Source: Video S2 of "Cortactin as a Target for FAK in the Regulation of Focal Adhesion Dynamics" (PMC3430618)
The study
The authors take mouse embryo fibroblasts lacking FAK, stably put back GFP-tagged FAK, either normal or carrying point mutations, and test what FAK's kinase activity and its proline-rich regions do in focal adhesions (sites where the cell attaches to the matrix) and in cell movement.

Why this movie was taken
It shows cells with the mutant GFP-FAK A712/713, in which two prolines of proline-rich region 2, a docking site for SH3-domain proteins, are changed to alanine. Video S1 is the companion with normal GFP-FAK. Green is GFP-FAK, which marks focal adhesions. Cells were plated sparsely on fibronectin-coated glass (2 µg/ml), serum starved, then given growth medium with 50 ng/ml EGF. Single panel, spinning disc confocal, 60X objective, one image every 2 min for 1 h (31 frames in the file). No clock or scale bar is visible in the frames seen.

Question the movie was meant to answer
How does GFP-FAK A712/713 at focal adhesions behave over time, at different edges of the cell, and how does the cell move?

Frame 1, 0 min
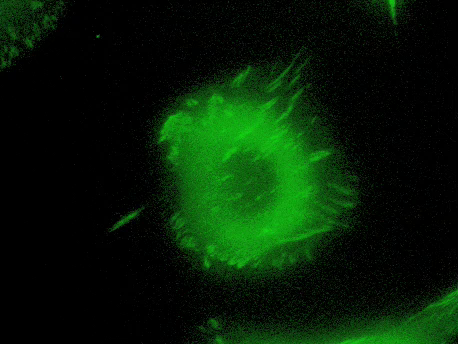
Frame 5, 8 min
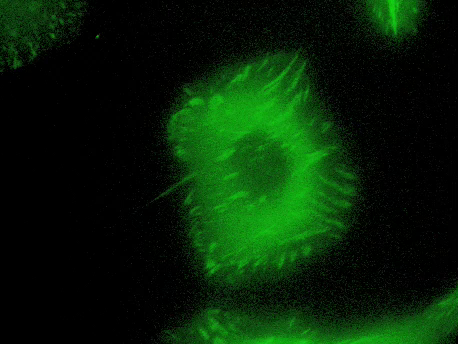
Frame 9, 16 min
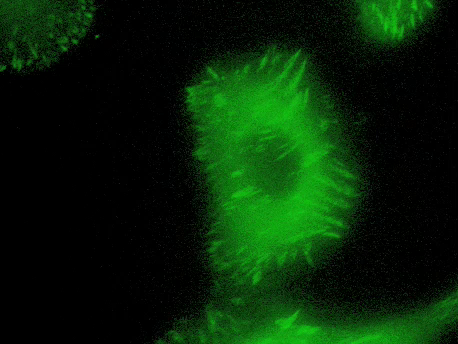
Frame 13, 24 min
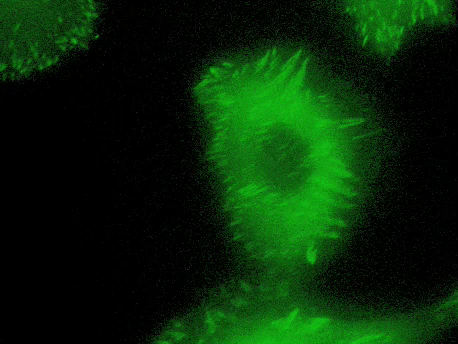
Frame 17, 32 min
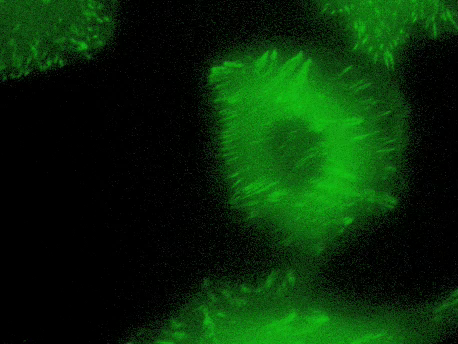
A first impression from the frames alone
Twice, letting go at one edge is followed within minutes by a new protrusion at a different edge. The tail strand is gone by about 12 min, and faint lamella and streaks appear at the opposite margin from about 18 min. The lower end withdraws at 34-38 min, and a dim extension appears at the upper rear corner by 40 min and spreads from 42 min. The local restart at the old front also falls at 42-46 min. In other fibroblasts, tail retraction can trigger spreading elsewhere (established). Inference: release of adhesion and membrane area, or a drop in tension, sets the timing of new protrusion here. This offers an alternative to contact inhibition for the repolarisation. Only two sequences are seen, so chance is possible.

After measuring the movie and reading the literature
Rear retraction before new protrusion: real, cause untested
In one crawling fibroblast, three outgrowths each came during or after pulling back at another edge, but that pulling back was almost continuous and two of the three also followed contact with a neighbouring cell, so the movie cannot show that letting go set the timing.

The tests that this claim needs could not be run. They are an imposed release of one edge with tension or Rac recorded, and spontaneous releases in many isolated mutant and normal cells. The available substitute, a lag test against time-shifted controls, came out against it: 0 of 4 cells gave a consistent forward lag.

The pieces that the first reader described are visible. A thin left strand is taken up by 12 min. A right fan begins as streaks at 16-18 min and broadens at 22-30 min. The lower end parts from the cell below at 36-38 min, and the upper-left corner turns outward at 34-36 min and is clear by 42-48 min. The right edge restarts at 42-46 min. So 3 of 3 protrusions in this one cell come during or after retraction elsewhere.

That count says little, because retraction hardly stops. The left edge is already retreating in the first frame, and the right edge is already creeping out. Area shows no step. Rear retraction does peak about 10 min before right protrusion, and most of the lower bridge is lost before the upper-left corner turns. These favour the reader, but they are single humps in one cell, in sectors chosen after viewing. Taken over the whole outline, gain tends to come before loss (frames 1-24).

Nor can contact be set aside. The lower neighbour is met at about 12-18 min, before the right fan speeds up; the upper-right neighbour is met at 24-30 min, before the right edge recoils and the upper-left corner extends. That accounts for 2 of 3 protrusions. It does not account for the third, which restarts with the upper-right neighbour still present and after the lower-right edge withdraws. Contact as the cause is therefore inference too. While the cells touch, the lower border depends on the watershed.

In the other movies 0 of 5 show a clear release followed by protrusion. In S1, with normal FAK, the lower lamella appears at 30 min and the upper-left spike is lost at 36 min. S3 looks similar, but its tail tip lies outside the frame at first. S5, S11 and S12 give no usable sequence.

The passages read in the paper concern adhesion lifetime, and Fig. 2B shows this cell without edge timing. Rear-first movement, long-range coupling and protrusion away from contact are in print in other cells. What remains is one confounded example of ordinary front-rear coordination.

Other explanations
1. Release of adhesion or membrane area, or a drop in tension, sets the timing (the reader's reading). For: 3 of 3 protrusions in this cell come during or after retraction elsewhere; the sector lags; the lower bridge is mostly lost before the upper-left corner turns; rear-first order and rear-to-front coupling exist in other cells. Against: retraction is near continuous, so almost any protrusion would follow it; the right edge moves before the strand goes; no area step; no whole-cell forward lag; S1 runs the other way by eye. No tension or Rac measure. About 25%.

2. Front pulls off the rear. For: frames 1-24 correlate best at -8 min; S1 at -2 min (0.51, 0.46) and S12 at -2 min (0.80, 0.37) at two thresholds, though a -2 min value can come from frame-to-frame mask jitter (inference); S1 order. S3: front at 6-12 min, tail inside the frame shortens from 14-18 min, but the tip was off-frame and the body's lower edge crept from 245 to 239 px in the first 10 min at the stricter threshold. Against: in the main movie right protrusion peaks after rear retraction. About 12%.

3. Chance overlap, with the haze step affecting the 40 min onset. About 8%. The protrusions themselves are real.

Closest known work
Nearest opened: PMC5863766 (excerpts). In Dictyostelium a repellent makes the rear retract first and the front follow about 16 s later; an attractant reverses the order; once cells move, no delay is found. Same question; here an unstimulated-by-gradient mammalian fibroblast and minutes.
PMC13279283 (opened, excerpts): imposed Rho contraction activates Rac at the far side, and Rac protrusion raises tension that activates Rho. Same long-range coupling; imposed by optogenetics, HL-60 and other cells.
PMC5988567 (opened, excerpts): neural crest cells lose protrusions at a contact and form new ones away from it; free-edge protrusions persist under FAK or Src inhibition. Matches the contact rival; different cells.
PMC4900667 (not opened, abstract): membrane tension limits actin assembly and secondary fronts in neutrophils. PMC4761371 (not opened, abstract): review of contact inhibition, including embryonic fibroblasts.
Chen 1979, 'Induction of spreading during fibroblast movement': recalled from memory, not found by search; a lead, not a test.
Left as new: only one more loosely timed, confounded example in a FAK A712/713 cell.

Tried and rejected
Plain threshold segmentation merged the cell with neighbours; replaced by seeded watershed and fixed rays. Loss/gain lag tests in 4 cells (main, S1, S3, S12): 0 of 4 gave a forward lag beyond shifted controls at every threshold tried. S3 gave 0.72 at +6 min at one threshold and 0.16 at the other; S12 gave forward 0.37 and 0.39 with shift fractions 0.42 and 0.21. Sector correlations with shift fraction 0.00 not accepted as proof: post hoc sectors, smoothed single humps, few shifts. No area step found.
Corrected from the first version: an unsupported literature entry was removed; the all-frame lag test did include the faulty masks; the S3 order is weaker than stated because the tail tip was off-frame.

